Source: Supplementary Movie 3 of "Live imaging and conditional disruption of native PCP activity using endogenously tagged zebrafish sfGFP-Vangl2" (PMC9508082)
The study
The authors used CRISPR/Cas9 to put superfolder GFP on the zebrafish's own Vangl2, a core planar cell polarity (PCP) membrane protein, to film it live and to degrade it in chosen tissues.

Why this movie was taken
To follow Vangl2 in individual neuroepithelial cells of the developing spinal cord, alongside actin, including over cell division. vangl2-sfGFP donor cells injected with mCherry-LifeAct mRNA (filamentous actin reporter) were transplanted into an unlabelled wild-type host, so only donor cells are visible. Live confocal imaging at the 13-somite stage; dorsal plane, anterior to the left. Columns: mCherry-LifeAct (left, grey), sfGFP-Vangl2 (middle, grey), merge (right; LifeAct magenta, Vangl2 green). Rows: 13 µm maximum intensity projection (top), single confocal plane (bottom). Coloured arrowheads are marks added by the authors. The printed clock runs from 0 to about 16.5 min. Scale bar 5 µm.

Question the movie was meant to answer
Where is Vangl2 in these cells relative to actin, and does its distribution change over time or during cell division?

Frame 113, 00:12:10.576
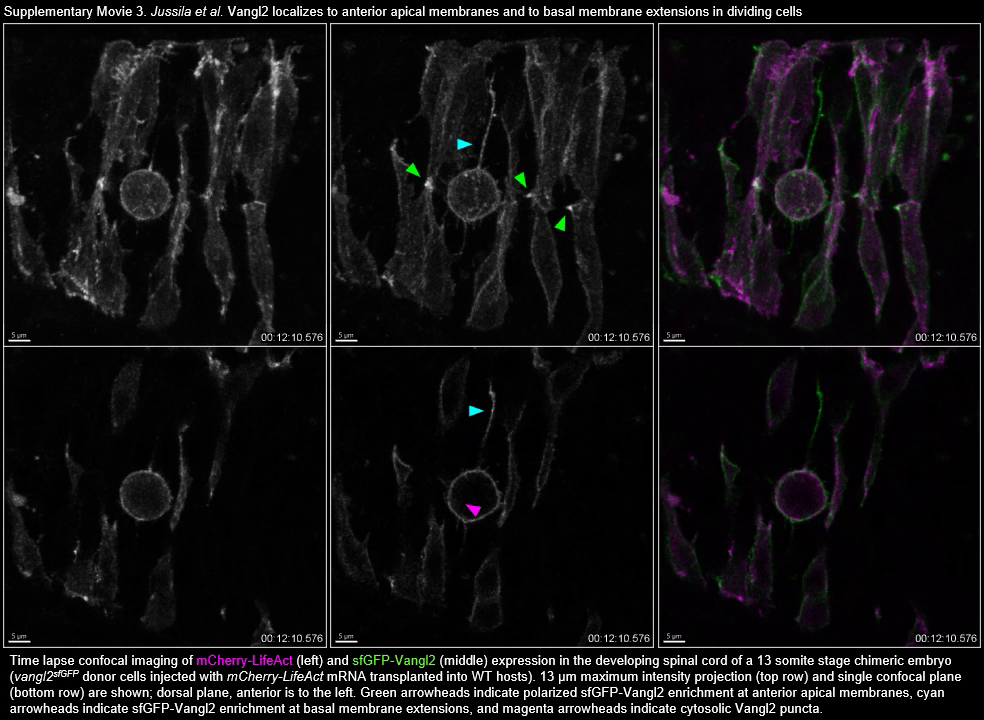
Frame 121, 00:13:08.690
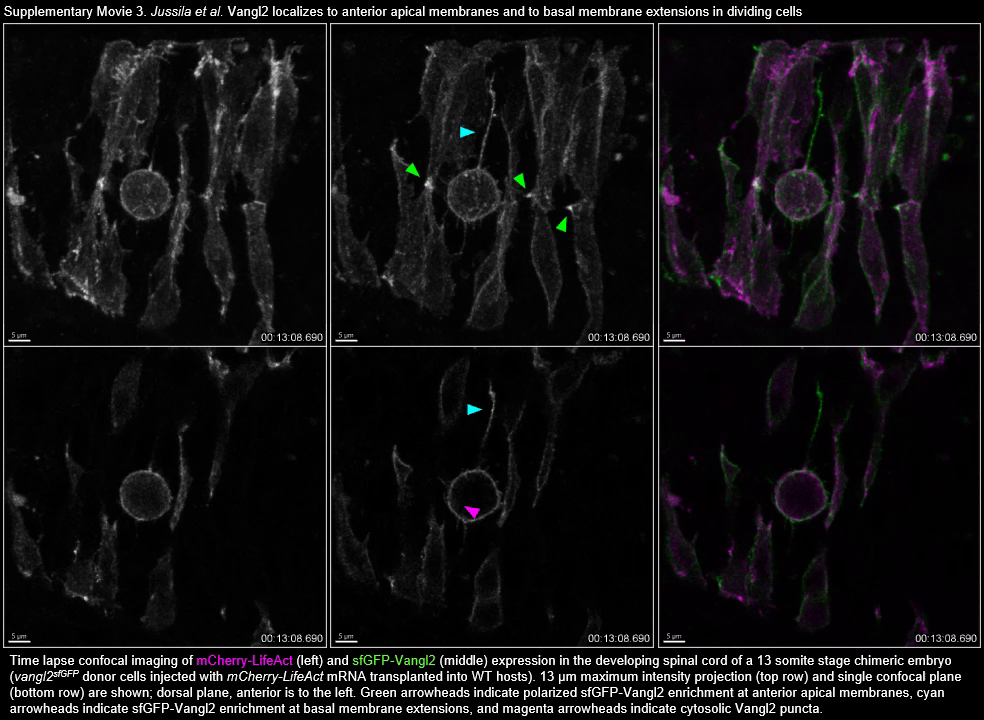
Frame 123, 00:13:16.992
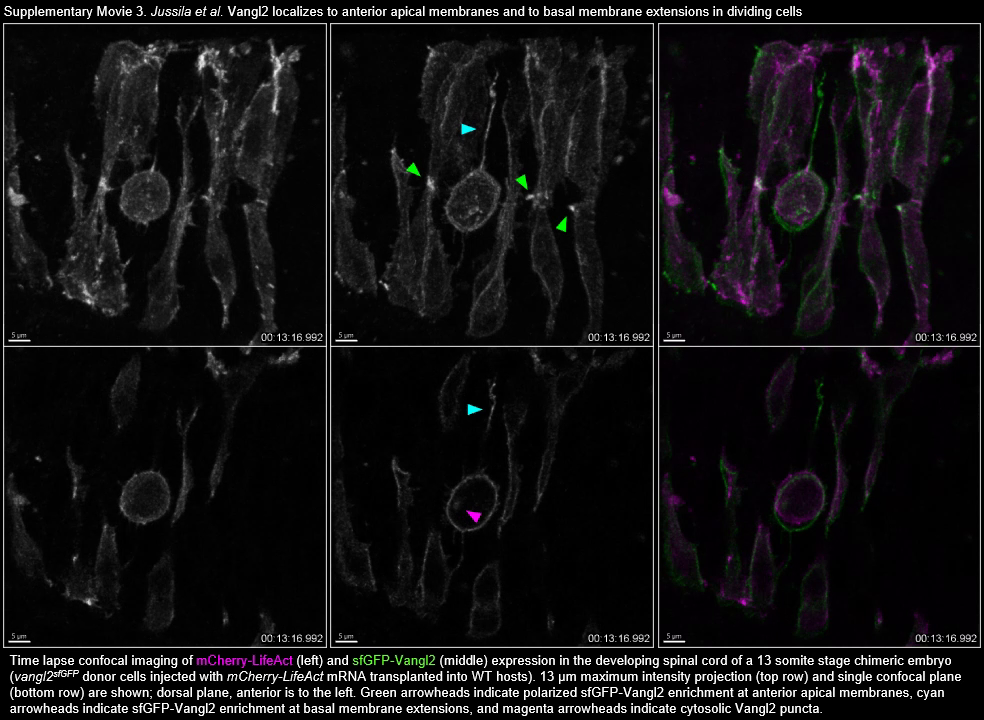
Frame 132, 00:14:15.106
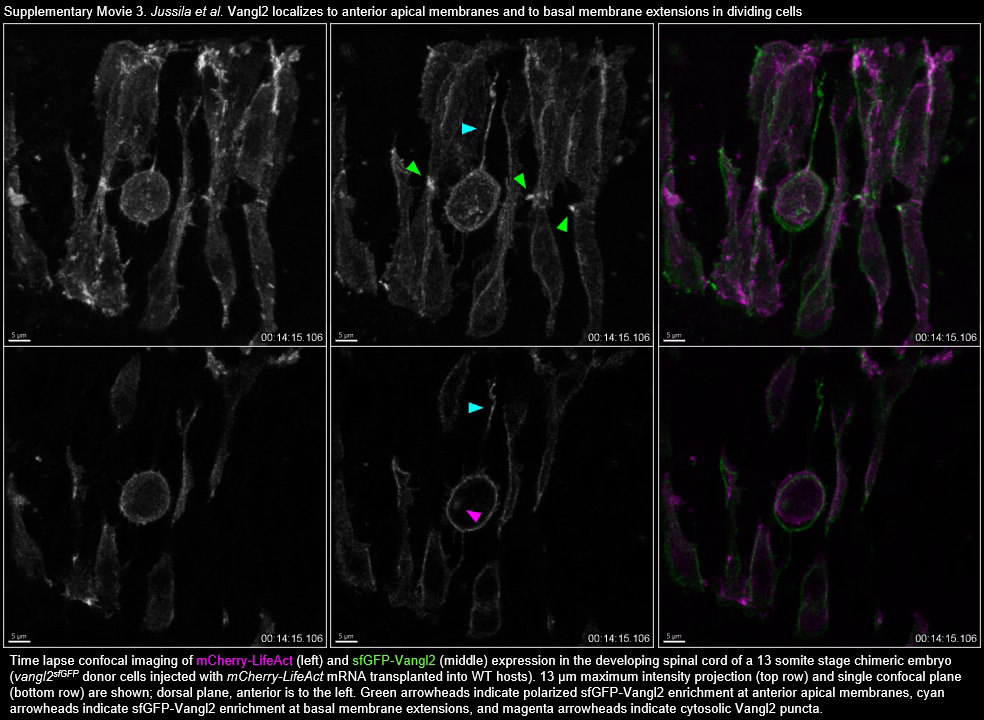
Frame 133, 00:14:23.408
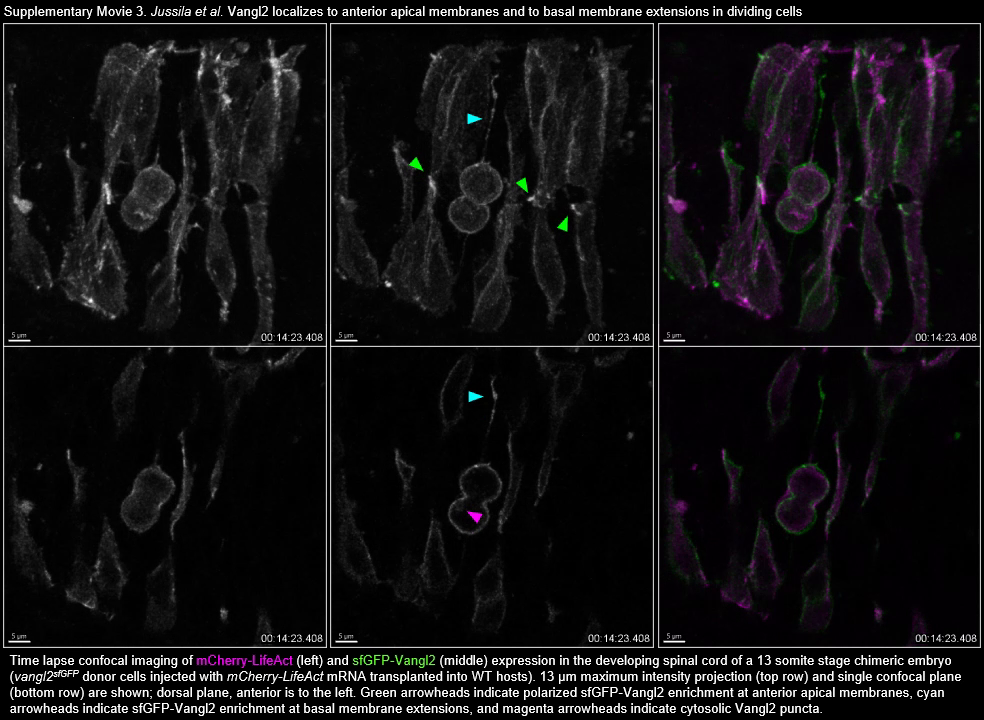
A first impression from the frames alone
The actin-depleted basal process becomes beaded and wavy before and during division. The frames show a smooth, continuous Vangl2 line along the process until about 12:02. It is beaded by 12:10 and wavier with larger beads at 13:17, after its LifeAct had nearly vanished by 9:58. Near the neck the projected Vangl2 also drops. Established physics: thin membrane tubes lacking cortical support can pearl into beads when tension or volume changes. My inference is that draining cytoplasm into the rounded body and losing cortical actin leaves a nearly bare membrane tube that pearls while still tethered. Vangl2 carriers or anchored Vangl2 clusters are the main alternatives. If the process pearls, the beads report tube mechanics and not PCP trafficking.

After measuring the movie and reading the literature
Dividing cell's thinned tail turns uneven
In one dividing zebrafish spinal cord cell, the thin stalk tying it to its base loses its actin signal and its Vangl2 label then becomes uneven, first at the far end and later along the dim shaft, much as stalk thinning, actin loss and swellings are already described in other dividing neural stem cells.

A neural progenitor rounding up to divide in the zebrafish spinal cord stays tied to its basal side by a thin process. The first reader saw its Vangl2 label turn from smooth to beaded and wavy, and proposed that an actin-poor membrane tube was pearling.

The tests that would decide this, a neutral membrane marker, a volume marker, tube radius and tension, cannot be run on this movie. Two measurements also speak against it. At the stated onset, with the distal end and one side spot left out, the shaft is no more uneven than before (0.21 against 0.17-0.24). And none of two informative dividing cells in Movie 4 clearly repeats the change: one carries a thin tail without a visible switch, the other has basal Vangl2 clumps before its process thins.

What is seen, in the one dividing cell here, is narrower. The movie holds 16 distinct images about 66 s apart, under an interpolated clock. LifeAct falls from the process first. Vangl2 near the neck then drops from 522 to 142 while the total is nearly kept. Unevenness over the whole process rises from 0.18-0.23 to 0.37-0.54, above a neighbouring process (0.11-0.23) and above simulated dimming and noise in all five later images. The early part of this is distal: a swelling present since frame 86 that brightens in place. The shaft breaks up only from frame 138, when it is dim. Waviness is about 0.25 um and temporary, and bright parts are no wider than earlier ones.

Ordinary mitotic thinning, with local spots left standing out, fits best. Whether the spots are swollen membrane or stable Vangl2 clusters is untested. Moving carriers are unlikely for the main spot, which stays put over six images.

The source paper reports Vangl2 on basolateral projections kept through division, but not beading or actin loss there in the passages read; Fig. 2, Fig. 3 and Supplementary Fig. 3 show no mitotic process. Both halves are known elsewhere: human radial glia thin their mitotic fibre until only varicosities show, and actin is absent from the basal process in mitotic zebrafish retina. Tension jumps pearl membrane tubes in a model system.

What is left as new is one spinal cord cell showing these in order, with endogenous Vangl2. Its practical use is a caution: Vangl2 spots on a mitotic process need a neutral membrane control before being read as PCP traffic.

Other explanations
1. Vangl2 clusters on an even strand become visible as the rest dims (about 33%). For: Vangl2 is punctate relative to membrane RFP in interphase cells, the distal swelling predates frame 113, Movie 4 clumps precede thinning, and bright parts do not become wider than earlier. Against: the main peak grows from 423 to 619 at 108-128. Needs a neutral membrane marker.
2. Side spurs, tip kink or contacts read as beads (likely for the y 115 spot at 118 and part of the tip; about 7% as the whole story). Against: shaft unevenness at 138-153 with these parts left out.
3. Vesicle carriers (about 3%). Against: the main spot is stationary over six images (86-138); fast carriers cannot be followed at 66 s.
4. Noise, dimming or focus (about 2% as the whole effect). Against: neighbour, cortex and simulation. Focus does explain loss of the lower process in the single plane. The neighbour keeps its signal (163-181), so bleaching does not explain the fall.

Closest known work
Nearest, PMC5290330 (opened): human radial glia; the retained M-phase fibre becomes nearly undetectable except for intermittent varicosities as cytoplasm streams to the soma, credited to earlier work. Differs: human cortex, GFP, frames 4-6 min apart; its neuroepithelial cells retract the fibre.
PMC2791877 (opened): zebrafish retina; actin distinctly absent from the basal process in mitosis and cytokinesis. Differs: no beading in the passages read.
PMC9950420 (opened): tension jump pearls membrane tubes pulled from vesicles. Same proposed physics, no neural cells.
PMC5356445 (opened): nothing on this in the passages found.
PMC8024337 (search abstract only, a check, not opened): Vangl2 and cytonemes.
Left as new: both known features in order in one zebrafish spinal cell, and endogenous Vangl2 in the uneven process.

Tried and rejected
Eight-second onset: rejected, images repeat about ten frames each. Shaft-wide beading at frame 118: rejected, CV 0.21 without tip and spot. Beads wider than before: not supported. Distal-only CV falls back to 0.27 and 0.26 at frames 148 and 153, within the earlier range. Mid-shaft CV at 128 is 0.22, also baseline. LifeAct as volume marker: uninformative (rho -0.01, 0.23, 0.06 at 118-138). Single plane: process leaves it. First trace left the tip at 108 and 118 and was replaced; a check failed on a print error; the neighbour trace at 153 in a check missed and was redone in a check. Wavelength against radius: tube unresolved. Searches for pearling protrusions found nothing close.

